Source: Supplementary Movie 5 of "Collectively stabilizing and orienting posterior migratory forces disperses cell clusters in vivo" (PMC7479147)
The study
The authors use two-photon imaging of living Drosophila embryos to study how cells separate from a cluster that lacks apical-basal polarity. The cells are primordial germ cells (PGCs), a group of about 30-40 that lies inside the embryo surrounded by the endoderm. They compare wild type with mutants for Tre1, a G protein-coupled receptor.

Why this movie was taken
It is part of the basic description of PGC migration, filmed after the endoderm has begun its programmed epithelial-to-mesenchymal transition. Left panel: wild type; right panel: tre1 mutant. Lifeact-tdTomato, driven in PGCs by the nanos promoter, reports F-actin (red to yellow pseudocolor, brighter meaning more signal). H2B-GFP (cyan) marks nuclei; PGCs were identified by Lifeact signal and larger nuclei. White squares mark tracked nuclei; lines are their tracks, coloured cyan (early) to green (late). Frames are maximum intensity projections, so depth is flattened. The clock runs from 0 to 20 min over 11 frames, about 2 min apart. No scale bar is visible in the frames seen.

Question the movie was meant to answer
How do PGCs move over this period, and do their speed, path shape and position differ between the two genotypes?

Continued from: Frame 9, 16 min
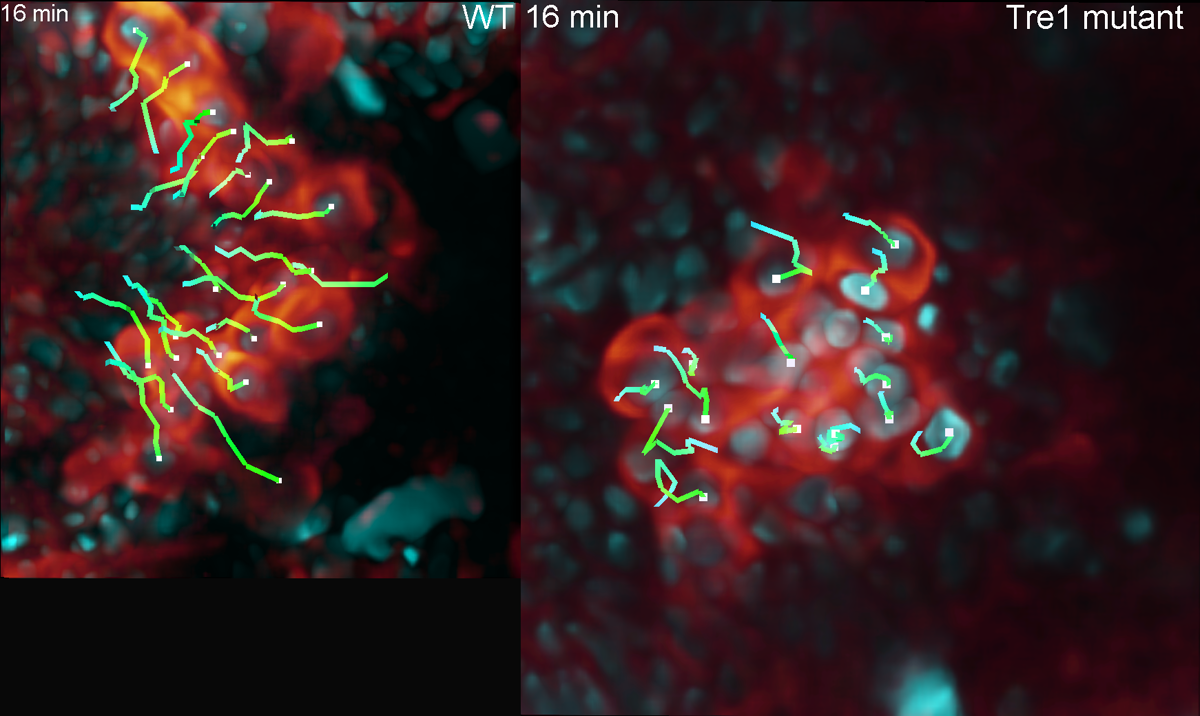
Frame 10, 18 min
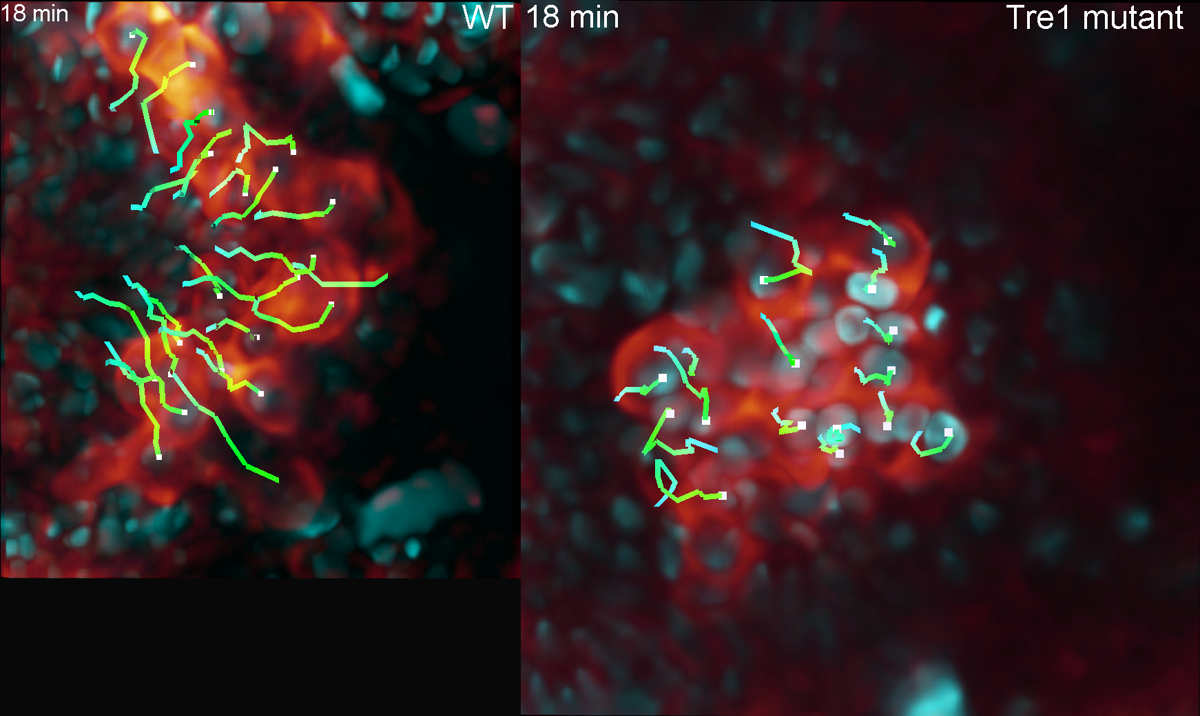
Wild-type PGCs stay dispersed, but many slow or turn, so their outward movement comes in runs rather than at a steady speed. The angular lower cell makes another outward step with its strongest F-actin still behind the nucleus. A contractile rear remains plausible, but that F-actin lies where the cell meets its inner neighbour, so it could equally be a contact not yet peeled away. Two right-hand nuclei bend upward, one upper nucleus keeps going while another doubles back, and the leading lower-left nucleus stalls as its neighbour veers inward. Such mixed headings rule out drift alone. The lowest track has lost its marker, but the dim PGC outline beyond its end persists, so that cell is still in view outside the lower group.

In the mutant, the nucleus now carrying the switched lower-left marker hardly moves, as before, so nothing here shows a burst ending. A marker below it continues inward and the upper edge nucleus slips outward. Most others only jog, and the cluster stays joined, consistent with motility that lacks stable outward polarity.

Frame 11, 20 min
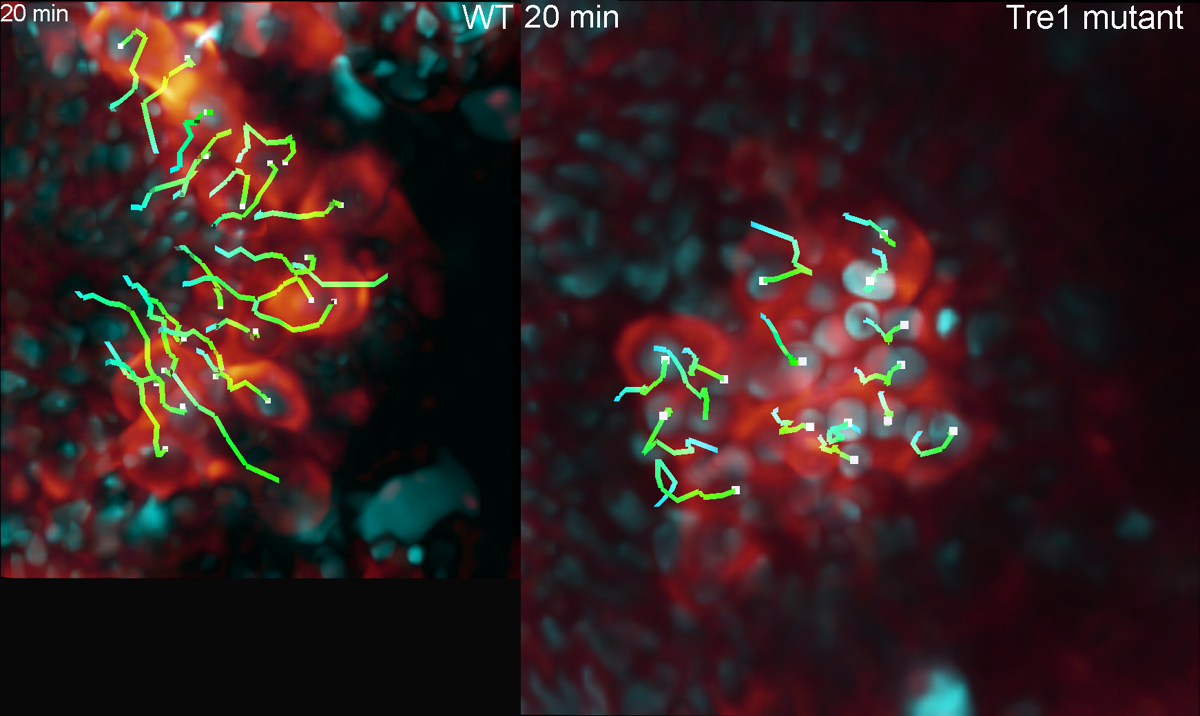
Wild-type PGCs end the movie dispersed but mostly pausing. The leading lower-left nucleus turns slightly back, two upper nuclei step back inward, and only a few cells, such as a right-hand one that bends sharply downward, move far. The lowest cell remains a separate dim ring. The formerly angular lower cell is now a smooth oval with a nearly complete F-actin cortex. Its brightest F-actin still lies on the inner side as its nucleus edges outward, so a contractile rear remains possible, but so does a contact not yet released.

In the mutant, a left-side track gains a long segment, but its marker was missing two minutes earlier and reappears on a dim nucleus. It may be a tracking switch and is weak evidence for fast movement. Several other nuclei shift slightly together, probably with the tissue. A few faint PGCs trail from the lower margin, but the cluster stays joined.

Over 20 minutes, wild-type nuclei moved about one PGC diameter net (median) and their spread grew about 1.5-fold, whereas mutant nuclei moved about half a diameter with no gain in spread. Tre1 is probably needed to sustain heading and release contacts, rather than for motility itself, though flattened depth and tracking switches prevent a fair speed comparison.

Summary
Primordial germ cells (PGCs) lack apical-basal polarity, so each must polarise its own actomyosin cortex, release its neighbours and migrate through the loosening endoderm. At 0 min both genotypes form compact clusters with F-actin around each cell and brightest at contacts. By 2–4 min PGCs in both are moving, and wild-type clefts begin to open. From 6 to 10 min many wild-type PGCs hold a heading: upper cells move up, the lowest moves down and one right-hand cell runs out. One upper-edge PGC elongates, pulls away and is clear of the cluster by 10–12 min; the lowest follows by 14 min. By 12–14 min the cluster has divided into looser groups. From 18 min many cells slow or turn, so migration comes in runs and pauses.

The tre1 mutant PGCs also move, but mostly jog, turn or reverse, and most remain together at 20 min. Their two largest late jumps (16 and 20 min) are not good evidence of fast movement: the first is a tracking switch and the second may be. Tre1 is probably needed to stabilise polarity and release contacts rather than to power motility, though this movie does not show the mechanism. Other work finds that Tre1 orients PGC polarity radially outward, with the rear toward the cluster centre, and that mutants move and turn inside a cluster they cannot leave (PMC9473612).

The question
The movie answers this partly. Path shape and position differ clearly (compare 0, 10, 16 and 20 min). Wild-type nuclei moved about one PGC diameter net (median of 20 tracks) and the spread of the group grew about 1.5-fold, while mutant nuclei moved about half a diameter (16 tracks) and their spread did not grow. The F-actin signal gives the same contrast without using tracks. All the wild-type nuclei in this comparison also shifted toward one side, farther than large nuclei outside the group, so image drift does not explain it but endoderm flow might contribute. True speed is unresolved: PGCs look similar in size in both panels but there is no scale bar, depth is flattened, some tracks end early and several switch nuclei. Many mutant PGCs are untracked. One embryo per genotype cannot show variability, and exit from the endoderm is not directly visible.

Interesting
1. Two wild-type PGCs kept F-actin on their inner side while moving outward: the upper-edge cell as it left (6 min) and a lower cell (14–20 min). This could be a contractile rear or an unreleased contact. Another movie of this study shows F-actin rising in the tail of separating PGCs, which favours a rear. Confidence is moderate. Imaging myosin II and E-cadherin in 3D, then laser-cutting that cortex, would separate these.

2. Several lower-left wild-type nuclei took similar downward-bending paths (10–20 min), while upper cells went the other way. They may share a guidance cue, follow one another or be carried by endoderm. I am fairly sure of the shared paths, but not the cause. Tracking endodermal nuclei and subtracting their motion would test this.

3. A mutant upper edge PGC moved inward (0–8 min) and later turned back across its path (12–18 min) without leaving the cluster, as if it can move but does not hold a direction. Confidence is low, because its marker may briefly sit on another nucleus at 10 min. Faster 3D imaging with sparsely labelled PGCs would verify this, and mutant PGCs dissociated in culture would show whether neighbours limit persistence.

